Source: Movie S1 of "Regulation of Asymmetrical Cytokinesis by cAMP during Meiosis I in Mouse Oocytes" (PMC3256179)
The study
The authors collect oocytes from ICR mice, remove the surrounding cumulus cells, and culture them in M16 medium. They raise intracellular cAMP with drugs (dbcAMP, IBMX or forskolin) and test what this does to chromosome behaviour and cell division in meiosis I.

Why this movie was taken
It is the reference movie for the live imaging. It is probably from the control group (DMSO medium, no cAMP-raising drug), with imaging begun after germinal vesicle breakdown, but the caption states neither. Grey is differential interference contrast; red is DNA stained with Hoechst 33342. Single panel, 20× objective, one image every 15 min for about 18 h. The clock at upper left gives hours:minutes:seconds from the start of imaging. No scale bar is given. More than one oocyte is in view; the caption does not say which one is the example.

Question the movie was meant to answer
Where are the chromosomes in the oocyte over time, and does the oocyte divide, when, and into what products?

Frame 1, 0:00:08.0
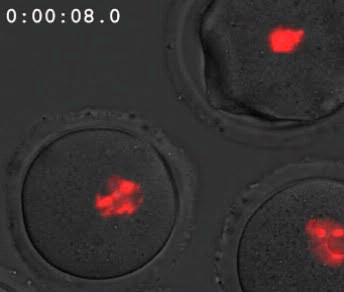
These are mouse oocytes in meiosis I, each a single large cell inside its zona pellucida, stripped of cumulus cells. From other work, high cAMP holds the oocyte in prophase I through PKA. When cAMP falls, CDK1–cyclin B becomes active, the germinal vesicle breaks down and the chromosomes condense. Microtubules then build a spindle without centrioles, and actin moves it from the interior to the cortex. That eccentric position makes division unequal: half the homologues go into a small polar body, and the egg keeps nearly all the cytoplasm before arresting at metaphase II. The study asks whether raised cAMP disturbs this positioning and division; this movie is probably the untreated reference.

The one oocyte wholly in view is undivided, with no polar body visible. Its Hoechst-stained chromosomes form a loose, clumped group, somewhat off-centre but well away from the cortex, and no nuclear outline is evident. This fits early prometaphase, before alignment, although the spindle is unlabelled. In the lower neighbour, DNA surrounds a round unstained body, possibly a persisting nucleolus, which would suggest an earlier stage. The upper neighbour has a compact DNA mass, and its surface is angular and pulled away from the zona, perhaps from shrinkage or poor health, so it is a less reliable guide to normal meiosis.

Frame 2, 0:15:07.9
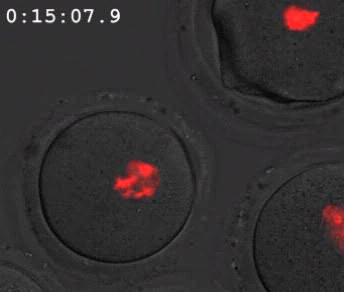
The oocyte wholly in view is still in what looks like early prometaphase I, and its chromosomes have not moved toward the cortex. The cell and its neighbours have all shifted together, so this is drift of the dish or stage; measured against its own cell outline, the chromosome group keeps the same slightly off-centre position. Within the group, the Hoechst-stained clumps look a little more distinct, with a clearer unstained gap between them. That could reflect continuing condensation or early microtubules rearranging the bivalents, but a small focus change would look the same.

Such slow progress is expected: in mouse oocytes generally, a bipolar spindle takes hours to organise from many microtubule-organising centres, and migration to the cortex follows later. The upper oocyte's DNA stays compact. The lower oocyte's DNA is now partly out of view, so the loss of its unstained round body from sight does not show that a nucleolus has dissolved.

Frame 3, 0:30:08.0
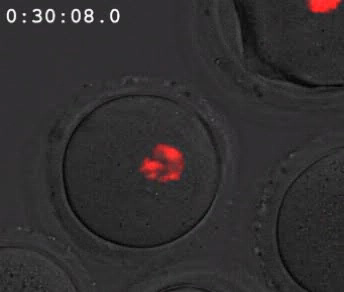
The oocyte wholly in view stays in apparent early prometaphase I: its chromosomes are neither lined up on a plate nor moving to the cortex, and the cell is undivided. The chromosome group keeps the same off-centre position relative to the cell outline and nearly the same overall spread, so this interval's shift is again drift carrying all the cells together.

Inside the group, the Hoechst-stained clumps are slightly rearranged and still sit around a less stained centre. Known live imaging of mouse oocytes shows bivalents gathering in a belt around the young microtubule mass before they align, and this loose, open arrangement could be an early form of that. It could equally be left over from chromatin that surrounded the nucleolus; without a microtubule label, the two cannot be separated.

The neighbours add little now: the upper oocyte's DNA is only partly in view and the lower one's has left the field.

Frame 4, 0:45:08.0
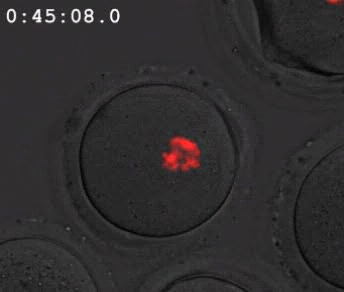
The chromosomes of the oocyte wholly in view may be starting to gather, while the cell stays undivided and apparently in early prometaphase I. The Hoechst-stained group now spans slightly less of the cell, roughly a tenth narrower. Its clumps form an incomplete ring, with one thick arc and smaller lumps around a clearer unstained centre. A tighter ring is what the prometaphase belt predicts, with bivalents pushed to the surface of a growing microtubule ball, so this frame favours that reading a little. It does not exclude chromatin left around a former nucleolus, and further condensation or a small focus change could also shrink the group; one interval cannot settle it.

Against its own cell outline, the group has not moved toward the cortex, so the shift of all the cells is still drift. This fits the known order in mouse oocytes, where spindle assembly precedes actin-driven migration. The neighbours' chromosomes are almost entirely out of view.

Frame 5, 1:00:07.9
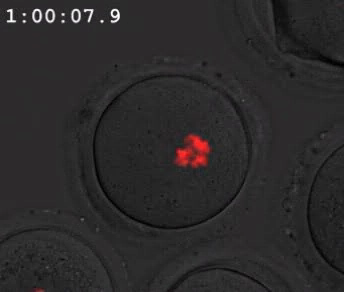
The chromosomes of the oocyte wholly in view seem to be drawing into a more compact cluster, and the cell remains undivided in what looks like prometaphase I. The thick arc of Hoechst-stained DNA has shortened into broader lumps, and the unstained centre has shrunk to a small gap, although the overall width of the group has barely changed. Bivalents have therefore probably rearranged within the group, perhaps pulled and pushed by growing microtubules.

The closing centre slightly weakens my earlier preference for a belt around a microtubule ball, which should keep an open middle when seen end-on. A belt turning relative to the viewer, chromatin collapsing into space once held by a nucleolus, or a focus change would all fit.

No metaphase plate has formed, and the group is no closer to the cortex relative to its own cell outline, so there is still no sign of spindle migration.

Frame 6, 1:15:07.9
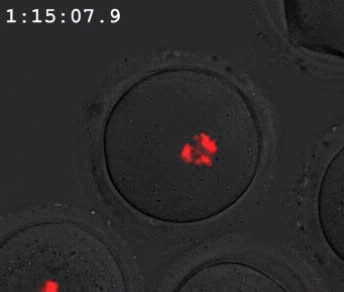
The chromosomes of the oocyte wholly in view are still being rearranged in apparent prometaphase I rather than steadily gathering. The Hoechst-stained group has reopened into three separate lumps around a weakly stained centre, while its overall width is almost unchanged. The closing of the centre that I read as compaction at one hour was therefore temporary, or only a change of focus or viewing angle.

Bivalents shifting around a growing microtubule mass would probably produce this back-and-forth, and the reopened middle again allows a belt seen roughly end-on. With spindle and kinetochores unlabelled, passive turning of the group fits as well.

Measured against its cell outline, the group lies, if anything, slightly nearer the cell centre, a shift too small to call directed movement. Migration to the cortex has not begun, no metaphase plate has formed, and the cell is undivided. Drift has brought part of the DNA of the lower-left oocyte into view, too little to stage it.

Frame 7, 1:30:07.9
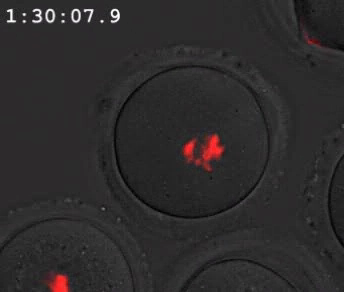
The bivalents of the oocyte wholly in view are still changing places in apparent prometaphase I. The three Hoechst-stained lumps have become two unequal masses, joined along one side by small, trailing clumps, so the ring is now an open U. The group spans about a tenth more than before, which argues against steady gathering.

This is unlikely to be anaphase: the masses are unequal and still linked, no metaphase plate came first, and mouse oocytes generally separate homologues many hours after nuclear breakdown. A belt around a growing microtubule ball, tilting or being reshaped, would probably give this form, but passive turning or a focus change could too.

The group is now moving inward: its distance from the cell centre has fallen at each time point since 0:45, from about 16% to 10% of the cell's diameter, opposite to cortical migration. The cell is undivided. In the angular upper oocyte, a thin crescent of signal now lines the cell edge. It is unlike the compact DNA seen earlier and may be dye or autofluorescence at the surface of an unhealthy cell, though DNA cannot be excluded.

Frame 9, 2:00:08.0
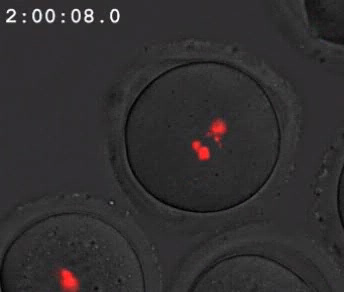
The bivalents of the oocyte wholly in view are still being reorganised in apparent prometaphase I. The U has broken into compact clusters: first a small and a larger one, and now a blurred one facing a pair of lumps, with tiny chromosome-sized pieces between. The two main groups lie about a sixth of the cell's diameter apart, centre to centre, but this is still unlikely to be anaphase, because the line between them has turned by about a right angle from one frame to the next and no plate came first. A turning or uneven belt of bivalents around a growing microtubule mass would probably look like this, with the blurred cluster at another depth. Clusters captured by separate microtubule centres would fit too.

The whole group keeps moving inward, from about 10% to 5% of a cell diameter off-centre in half an hour. In other work, actin-dependent activity in the cytoplasm centres large objects even in meiosis I (PMC7054987), so the young spindle is probably being centred before any cortical migration, although actin is unlabelled and a changing focal slice could add to the shift. The lower-left oocyte's DNA, now almost fully in view, forms one elongated mass, possibly more gathered. The angular oocyte's crescent has faded although its edge remains visible, making settled chromosomes there less likely.

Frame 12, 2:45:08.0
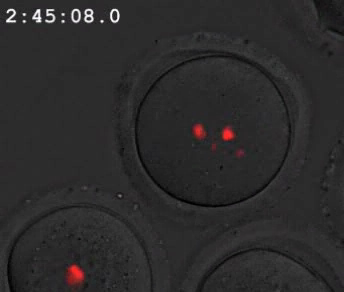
The bivalents of the oocyte wholly in view have spread into separate clusters rather than gathering on a plate, so it still looks like prometaphase I. Their grouping changed at each time point, ending as two compact clusters and two small, faint ones, scattered over about a third of the cell's diameter. The main pair is no further apart than at two hours, and its axis has swung again, so this still does not look like anaphase.

Less Hoechst signal is in focus here while the lower-left oocyte's DNA stays bright, so some bivalents probably lie at other depths rather than having bleached. That fits chromosomes spread over a large microtubule ball, but such uneven scatter weakens my belt reading, and clusters held by separate microtubule centres fit as well. The group stays near the cell centre, so migration has not begun.

The lower-left oocyte's DNA has shortened into a rounder mass, perhaps from gathering or turning.

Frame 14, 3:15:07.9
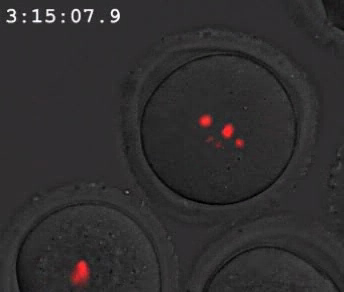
The bivalents of the oocyte wholly in view are still in apparent prometaphase I, but their arrangement has steadied and begun to draw together. The same main clusters can be followed throughout: the two large ones approach each other by roughly a sixth over the half hour, and the small outlying one brightens and closes in late, so three now form a gently curved row. Growing microtubules probably pull and push them into order, although a tilt of the group could also shorten these distances.

The row is not yet a convincing metaphase plate, because gaps remain and two faint pieces lie to one side. Together they outline a flattened ring, which partly revives the belt reading if the faint side lies at another depth. Separate microtubule centres remain possible. The group stays near the cell centre and the cell is undivided, so migration has not begun.

The lower-left oocyte's DNA, still one mass, is narrower and elongated again; this may be a gathering plate tilting, rather than a steady rounding.

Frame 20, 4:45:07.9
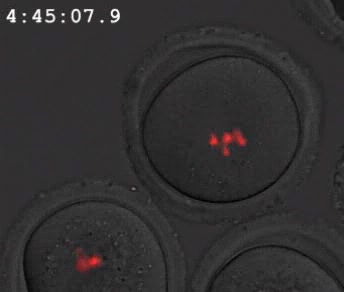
The bivalents of the oocyte wholly in view are congressing into one uneven band, the clearest step yet toward a metaphase I plate. The two large Hoechst-stained clusters closed steadily, their separation falling by about 40% over the first hour, and joined with the smaller ones into a nearly continuous row by 4:15. Microtubules organising into a bipolar spindle would probably do this, with the row marking its middle. The row then stopped tightening: it broke into finer lumps, one projecting sideways, so alignment looks incomplete or the band is tilting.

One correction: the curved row at 3:15 was not settled, because the small outer cluster swung to the other side of its neighbour by the next time point.

The group moved off-centre by under a tenth of the cell's diameter, mostly by 4:00, then stayed there. That is too little to call cortical migration, and the cell is undivided.

The lower-left oocyte's compact DNA mass has developed arms, perhaps from turning or bivalents shifting out of line.

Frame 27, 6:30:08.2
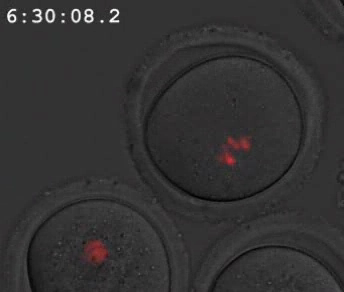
The chromosomes of the oocyte wholly in view have begun a slow, sustained move off-centre while their alignment has loosened again. Relative to the cell outline, the Hoechst-stained group's distance from the centre roughly doubles, from about 8% to 15% of the cell's diameter, in one steady direction. Such persistence suggests early spindle migration. Actin, which drives this in mouse oocytes, and the spindle are unlabelled, so slow cytoplasmic flow remains possible; a wide gap to the cortex persists.

The band I took as approaching a plate did not hold: it broke up by 5:30, became a tilted mass, then opened into two groups at 6:15. The gap narrowed again by 6:30, so this is probably not anaphase; bivalents seen obliquely around a turning spindle fit better. The cell is undivided.

The lower-left oocyte's DNA is also moving outward, from roughly 8% to 13% of its cell's diameter off-centre as judged from the visible part of its outline. It has drawn in its arms and become a round mass with a dimmer spot inside, possibly a ring-shaped plate now seen end-on.

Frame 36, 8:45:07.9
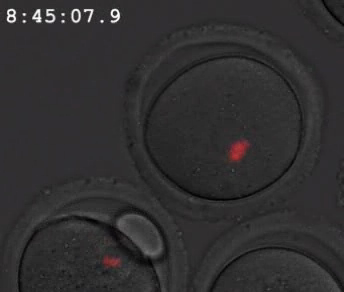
The lower-left oocyte has carried its chromosomes outward and now appears to be extruding its first polar body, while its wholly visible neighbour has only now aligned its chromosomes. In the lower-left cell, the DNA stays a single mass through 8:15 while moving from roughly 13% to 22% of a cell diameter off-centre, probably spindle migration. It becomes faint and loose at 8:30 as the nearby cortex brightens. Within 15 minutes a smooth body, about a third of the cell's length, bulges out and the egg surface pulls away from the zona there. Anaphase and asymmetric cytokinesis would probably do this, with actomyosin pinching off cortex over the spindle. A compact DNA bar remains in the egg, with faint signal toward the boundary; none is visible inside the new body, so homologue segregation and complete abscission are unproven.

The other oocyte's two groups rejoined by 7:00 and compacted into a short bar, probably a metaphase I plate, confirming that the earlier gap was not anaphase. Its broad side faces the nearest cortex, suggesting a spindle pole points there. The DNA barely moved further off-centre, so migration has paused or was overstated.

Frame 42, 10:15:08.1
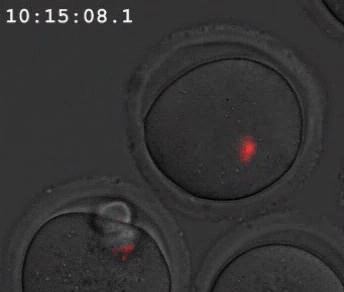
The wholly visible oocyte is still at apparent metaphase I, undivided, while its lower-left neighbour reshapes its extruded cytoplasm. In the first cell, the compact DNA bar turns by roughly a quarter of a right angle and, mostly after 9:30, shifts sideways. Its distance from the cell centre rises only from about 18% to 21% of the cell's diameter. The bar's broad side still faces the nearest cortex, so the unlabelled spindle is probably reorienting and moving slowly outward; passive turning is possible.

In the lower-left cell, the smooth bulge broadens at 9:00, then divides into a round lobe and a flatter one by 9:15. Unstable cortical contractility could do this. The flatter lobe then blurs across the egg's edge, through retraction or sliding over the egg, so the bulge I described at 8:45 was not a settled polar body. Faint Hoechst signal at the round lobe from 9:15 hints that it received chromosomes. The egg's DNA fades, then reappears as scattered pieces beneath the lobes, without a clear metaphase II plate.

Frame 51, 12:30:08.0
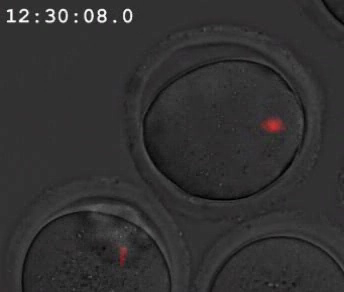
The wholly visible oocyte is now carrying its chromosomes to the cortex, the sustained spindle migration that earlier notes could not establish. The Hoechst-stained mass moves from about 21% to 33% of a cell diameter off-centre, slowly until 11:00 and faster after 11:30, and swings nearly 50° around the cell centre on the way. The cell outline and the cytoplasmic texture show no matching turn, so the spindle probably moves through the cytoplasm rather than riding a rotating cell. Actin probably drives this, though neither actin nor the spindle is labelled.

The mass turns through about a right angle, broadening midway, until its long axis points at the cortex. By 12:30 the nearby surface bulges slightly between two shallow shoulders. This could be early anaphase stretching the chromosomes along the spindle while the cortex starts a polar body; equally, an intact plate may have turned, laying the spindle parallel to the cortex. No separate DNA masses or cleavage are visible.

In the lower-left oocyte, the round lobe flattens by 11:00, regains a clear edge at 11:45 and then fades to a thin cap. That return favours sliding or focus change over simple collapse, though retraction remains possible. The egg's scattered DNA gathers into a short bar by 11:30 and largely stays so, possibly a metaphase II plate, but polar body retention remains unproven.

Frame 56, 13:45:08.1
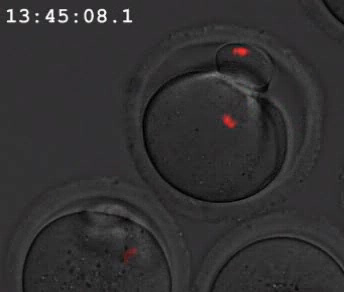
The wholly visible oocyte completes anaphase I and divides unequally, extruding a first polar body. Until 13:00 the chromosomes stay one mass, its long axis pointing at the shouldered cortex. At 13:15 they open into a loose ring, with bright lumps on either side of that axis, and the egg's edge draws away from the zona; this is probably homologues beginning to separate, seen obliquely. By 13:30 a polar body has pinched out, about a third of the egg's width, and its faint DNA and the egg's set lie along nearly the same line as the two lumps. By 13:45 both cells hold bright, compact DNA sets, so homologue segregation is well supported here; complete abscission is not shown.

Separation across the mass's long axis suggests that it was an intact plate seen edge-on, with the spindle lying along the nearest cortex, so my early-anaphase reading at 12:30 is unlikely. In other work, anaphase I lasts about 25 minutes and some mouse oocytes start it with the spindle not perpendicular to the cortex (PMC6168559). The polar body emerged roughly 50° around from where the chromosomes faced at 13:00, in the direction of their earlier swing, so the spindle probably kept moving round until one pole pointed outward; egg rotation is not excluded. The egg's set lies well below the cortex, perhaps pushed inward by spindle elongation, and the cortex beside the neck folds, consistent with actomyosin contraction.

The lower-left oocyte's DNA bar tilts and dims; its polar body remains uncertain.

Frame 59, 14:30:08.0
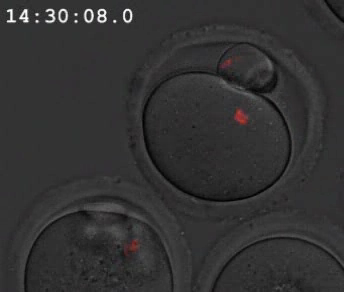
The wholly visible oocyte settles after its unequal division, and its remaining chromosomes move back toward the cortex beneath the polar body. By 14:00 the fold beside the neck has gone and the egg surface is smooth, probably as cytokinetic contraction relaxes. The egg's Hoechst-stained set then moves from about a quarter to about a fifth of an egg diameter from that boundary, mostly by 14:15. Actin flow and re-formation of a spindle near the cortex could do this, though spindle shortening or egg rotation also fit. The set stays compact, with no sign of a re-formed nucleus, as expected when CDK1 activity rises again for meiosis II. Its broader shape at 14:30 could be chromosomes rearranging or a plate turning, so metaphase II is not established.

The polar body persists and rounds up, while its DNA dims and becomes a thin streak at one side through dispersal or loss of focus. Abscission remains unproven.

The lower-left oocyte's DNA stays one irregular mass beneath its thin cap, showing no further division.

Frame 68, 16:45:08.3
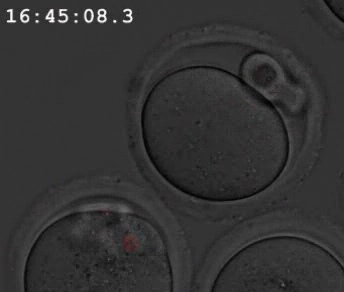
The wholly visible egg stays undivided after its first division, while its polar body becomes mechanically unstable. The polar body shows two lobes at 14:45–15:00, looks like one body at 15:15–15:30, shows two lobes again at 15:45–16:00, and is then drawn out by 16:30 into a rounded part and a tail along the egg's shoulder. Residual actomyosin contractility, or early degeneration, could do this, and rolling of a lobed body could make the lobes come and go. Its dark round centre may be a vacuole or an overlapping lobe. Bright DNA sits in the other, clearer lobe at 14:45, but only faint traces remain visible after 15:00.

The egg's chromosomes move slightly closer to the polar body boundary, to about a sixth of an egg diameter at 14:45–15:00, and then stay near there. They stretch into two clumps at 15:00, look compact at 15:30, fade at 15:45–16:00 and disappear from view by 16:15. The egg surface remains smooth and no nucleus forms, so they have probably left the focal plane, with some dimming, rather than decondensed. At 14:45–15:00 the elongated set lies along the boundary; a metaphase II plate would more often stand across it, because mouse spindles then usually lie parallel to the cortex (PMC3179692). Metaphase II remains unconfirmed.

The lower-left egg's dimming DNA becomes a round, ring-like mass, possibly a metaphase II plate seen end-on. A faint DNA speck beside its cap from 15:45 slightly favours a retained polar body.

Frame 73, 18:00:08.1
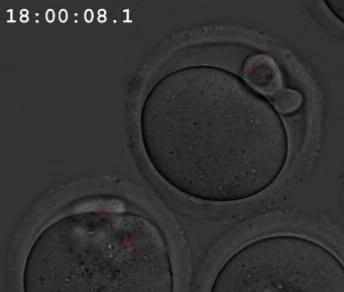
The polar body of the wholly visible egg is constricting into two lobes, while the egg itself stays smooth and undivided. Its tail narrows at the base and, between 17:15 and 18:00, rounds into a smaller lobe, probably through residual cortical contraction or early fragmentation; first polar bodies of mice often degenerate within hours. Complete separation is not shown. This lobe comes from the existing polar body and shows no DNA, so it is unlikely to be a second polar body.

Hoechst-stained DNA reappears in the larger lobe at 17:30 and shifts along the edge of its dark centre. The earlier fading was therefore at least partly loss of focus, and a vacuole displacing the chromosomes now seems likelier than an overlapping lobe. The egg's own chromosomes stay out of view, so metaphase II arrest fits but is unconfirmed.

In the lower-left egg, the ring loosens into an irregular strip, perhaps a plate tilting. Persistent DNA at the cap's base further favours a retained polar body.

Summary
Mouse oocytes divide unequally because the spindle must first gather the bivalents and then reach the cortex, where actomyosin pinches off a small polar body; from other work, actin drives that migration. In the wholly visible oocyte, the Hoechst-stained chromosomes begin as a loose group about 15% of a cell diameter off-centre, move to the cell centre between 0:45 and about 2:15, and scatter into separate clusters by about 2:00–3:15. They line up around 4:15, loosen again, and align as a compact bar by about 8:30–8:45. They move off-centre from 3:15, in steps: about 8% by 4:00, 18% by 8:00, and about a third of a cell diameter by 12:30, fastest after 11:30, while swinging around the cell. Separation begins around 13:15, a polar body has emerged by 13:30, and both products hold DNA at 13:45. The egg then stays undivided while its polar body becomes lobed (14:45–18:00). The lower-left oocyte's chromosomes move outward earlier, to about a fifth of a diameter off-centre by 8:15, and it extrudes cytoplasm around 8:45. Spindle, actin and kinetochores are unlabelled, so their roles are inferred.

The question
The movie answers this clearly for the wholly visible oocyte's division and partly for what follows. Its chromosomes are almost exactly central at 3:15, close to the cortex at 12:30, and divided between a large egg and a small polar body at 13:45. The division is therefore unequal, at about 13:15–13:45. The egg's chromosomes leave view by 16:15, so metaphase II arrest is unconfirmed, and complete abscission is not shown. The lower-left oocyte probably divides around 8:45, with DNA beside its cap late on (15:45–18:00), but its segregation is less certain. Treatment is unstated and no comparison group is shown here, so nothing follows about cAMP.

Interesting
1. The oocyte with scattered clusters divided almost five hours after its neighbour, whose DNA stayed one mass. In other work, control mouse oocytes extruded a polar body about 8.8 h after culture began, and eggs with more chromosome errors took longer (PMC11099657), so this oocyte is probably the slow one. Poor early gathering may have prolonged checkpoint signalling, but a different starting stage could also explain this. Confidence: high for the delay, low for its cause. Test: image kinetochores and Mad2 from nuclear breakdown, inhibit Mps1, and count chromosomes in the products.

2. Before anaphase the chromosomes formed a mass pointing at the nearest cortex, then separated roughly across its long axis, and the polar body emerged about 50° further round. The spindle may have lain along the cortex and brought one pole outward only as the homologues separated. Most of the oocyte's elongation arose by about 6:00, before this; only a last small increase accompanied the chromosomes' arrival (12:15–13:00), and it was lost at 13:15. Confidence: fairly high for the separation axis, moderate for spindle movement. Test: mark the cortex, image spindle and actin in 3D every few minutes, and inhibit myosin II.

3. The polar body split into lobes, one with a dark round centre that seemed to displace its DNA. This could be residual contractility, vacuolation or early death, perhaps aggravated by Hoechst illumination. Confidence: high for lobing, low for cause. Test: vary light dose, and label membranes, myosin II and caspase activity.

